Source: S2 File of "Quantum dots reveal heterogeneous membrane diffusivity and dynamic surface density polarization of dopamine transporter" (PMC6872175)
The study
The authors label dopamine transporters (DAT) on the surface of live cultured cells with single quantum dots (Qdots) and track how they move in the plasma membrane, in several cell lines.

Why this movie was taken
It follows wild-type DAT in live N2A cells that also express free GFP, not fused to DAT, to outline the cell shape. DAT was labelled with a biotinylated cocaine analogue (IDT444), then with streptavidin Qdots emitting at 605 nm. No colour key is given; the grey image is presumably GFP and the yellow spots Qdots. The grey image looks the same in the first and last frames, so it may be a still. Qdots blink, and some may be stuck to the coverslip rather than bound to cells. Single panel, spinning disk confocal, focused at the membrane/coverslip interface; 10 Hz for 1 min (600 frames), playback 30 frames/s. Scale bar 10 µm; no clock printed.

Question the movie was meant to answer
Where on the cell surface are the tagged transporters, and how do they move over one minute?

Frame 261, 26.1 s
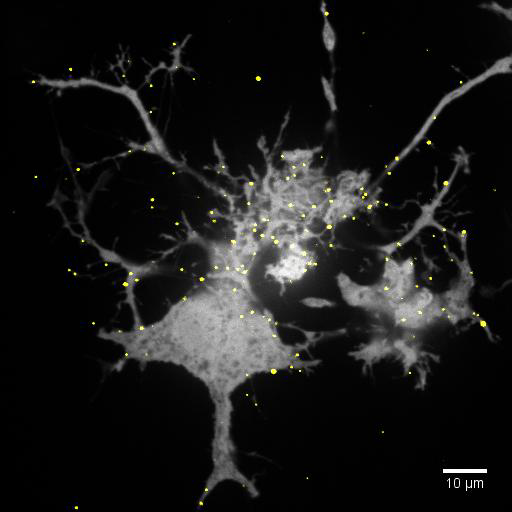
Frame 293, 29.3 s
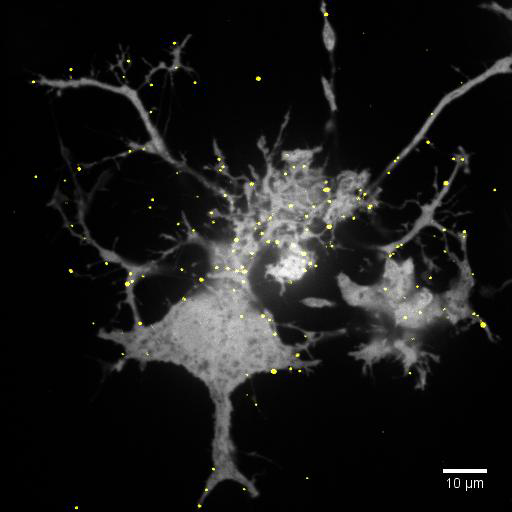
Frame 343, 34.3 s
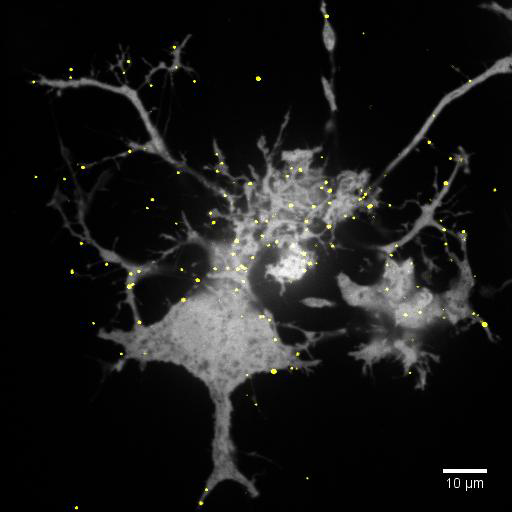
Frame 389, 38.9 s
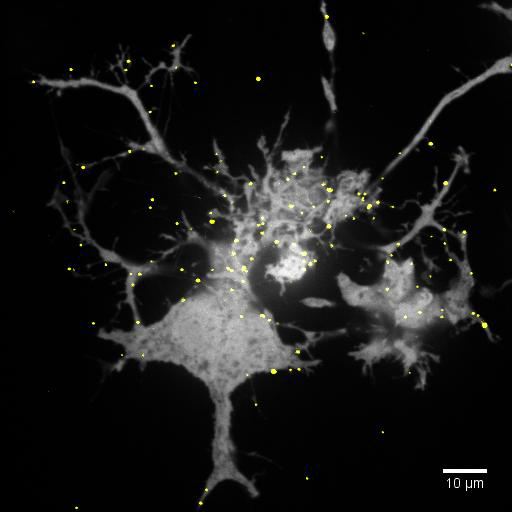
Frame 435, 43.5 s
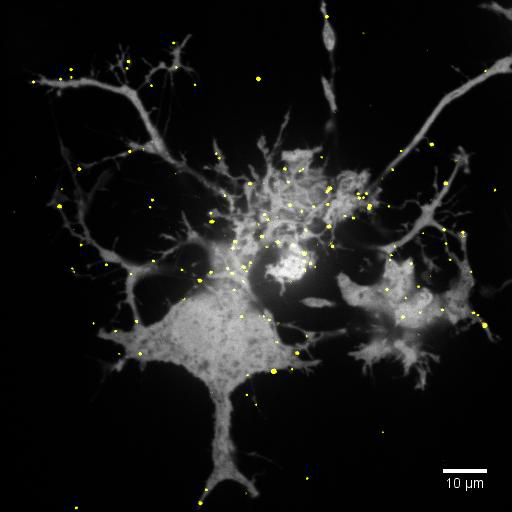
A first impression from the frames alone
A transporter is reversibly arrested: it creeps up the neurite base, holds for about 25 s, then returns. Seen in the contact sheets: a Qdot at the neurite base creeps roughly 1.5-2 µm from the body into the stem between about 24 and 31 s. It stays within a few tenths of a micrometre until about 56 s, then goes back roughly 2 µm by 60.0 s. The notes do not follow it. It matters because most held Qdots here could simply be stuck to glass, while one that arrives, stops for a long time and leaves is better explained by reversible trapping. Inference: a cytoskeletal or scaffold-bound domain, a clathrin structure that fails to internalise, a curvature trap or barrier at the neurite neck, or temporary Qdot contact with the glass. Distances are read by eye at 0.2-2 s sampling, and identity assumes no swap during blinking.

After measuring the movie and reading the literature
One tagged transporter pauses at a neurite base
One labelled dopamine transporter drifts up into the base of a cell extension, stays within about a third of a micrometre for roughly ten seconds while still jiggling, and then leaves down the opposite side; pauses like this are about as common in this movie as chance wandering along a line would give.

The tests that would show trapping are missing or came out against it, so I put them first. Three of 44 mobile Qdots in this movie make a tight pause and move on. Ordinary diffusion confined to a line, at each Qdot's own rate, would give 2.75 such pauses on average; free diffusion in a plane would give 0.6. If transporters run along edges, as the authors report, no trap is needed to explain the number of pauses. Only one of the three pauses is at a neurite neck, so a special role for necks is untested. There is no actin, clathrin or live membrane channel.

What is seen is one Qdot at one neurite base. From frame 241 it is found in every frame with no step above 0.31 µm, and the stage is steady to 0.06 µm. It climbs about 1.5 µm and reaches the stem at 30 s. For ten seconds it wanders about 1 µm sideways, crossing the stem from right to left. It is tight, within about 0.3 µm, only from 40 to 49.5 s, then loosens and leaves near 55 s. It goes down the left flank, having come up the right. The first reader's 25 s arrest and return are therefore a shorter pause and a passage across the neck.

During the tight phase it is not simply glued down. Its one-second spread is about ten times that of 11 immobile Qdots, and static dots added to the same frames jitter far less. A loose tether to glass, or motion of the stem, remains possible: the grey image is a still, and one neighbour shifted about half a micrometre sideways in both intervals, though none shared the target's large vertical moves.

For this track alone, the pause is unlikely under line diffusion (P 0.008 for 15.6 s), but the track was picked because it paused. Its D of 0.0097 µm²/s and alpha of 0.38 sit near the paper's edge medians, 0.010 and 0.51, yet it lies 0.6-0.8 µm inside the outline, so edge confinement is inferred.

The source paper's Fig 8 shows another transporter going fast, slow at the edge and fast again, called transient trapping. In the other movies S4 has 2 of 42 pauses (approximate), S9 a Qdot slow at the edge, and S8 none by the strict rule. What is left as new is one example at a neurite base.

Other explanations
1. Chance slow stretch of one-dimensional diffusion, found by searching: about 20%. For: 3 of 44 against 2.75 expected. Against: single-track 1D P 0.008 or less, and change-points.
2. Specific trap (scaffold, actin domain, clathrin pit): about 10%; untested, no such markers. Wandering over 0.3 µm is wide for one pit (established knowledge).
3. Glued to glass: under 5%. Loose tether to glass: about 5%, not excluded.
4. Movement of the stem itself: about 5%. GFP is a still (late/early 0.9999). Few neighbours have usable data; they do not share the large y displacement, though one moved -0.45 and -0.54 µm in x in the same two intervals.
5. Swap by blinking after frame 241: under 2%.
6. Compression: simulated errors 0.004-0.009 µm; rejected.

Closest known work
Nearest: PMC6872175 (source, opened): Fig 8 transient trapping of DAT-Qdots at a cell edge with release. Same label and rate; differs in cell (HEK293T, RFP-DAT) and site. Left as new: one example at an N2A neurite base, crossing from one flank to the other.
PMC5511133 (opened, passages): DAT and a cocaine analogue concentrate in filopodia and cell edges; no single tracks in the passages read.
PMC12921695 (opened, passages): DAT Qdot tracking in HEK-293, confined motion and switching to a less mobile state when with D2S; no neurites in the passages read.
PMC5622129 (opened, passages): DAT nanodomains in neurons, about 70 nm, cholesterol-dependent.
PMC6297241, PMC2901346 (abstracts only, not opened): directed motion of EphB2; confinement of alpha7 nAChR.

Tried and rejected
Chroma estimator: tighter hold (D 0.00017 µm²/s at 0.5-2 s, close to glass), rejected because positions pile up relative to 8-pixel blocks. The hold survey was redone with luma: still 3 of 44, but only two tracks (68, 72) are in both lists; 22 dropped out and 80 came in, so the count depends on estimator and threshold (0.10 then 0.12 µm). The 1D null in a check used too small a D; redone in a check. The claim that holds exceed chance was dropped after a check. S3 dwell times not used: its 400 frames do not match 30 min at 0.1 Hz. Not run: live actin, clathrin or membrane comparison (no such channel); neck-versus-edge comparison (one neck event).

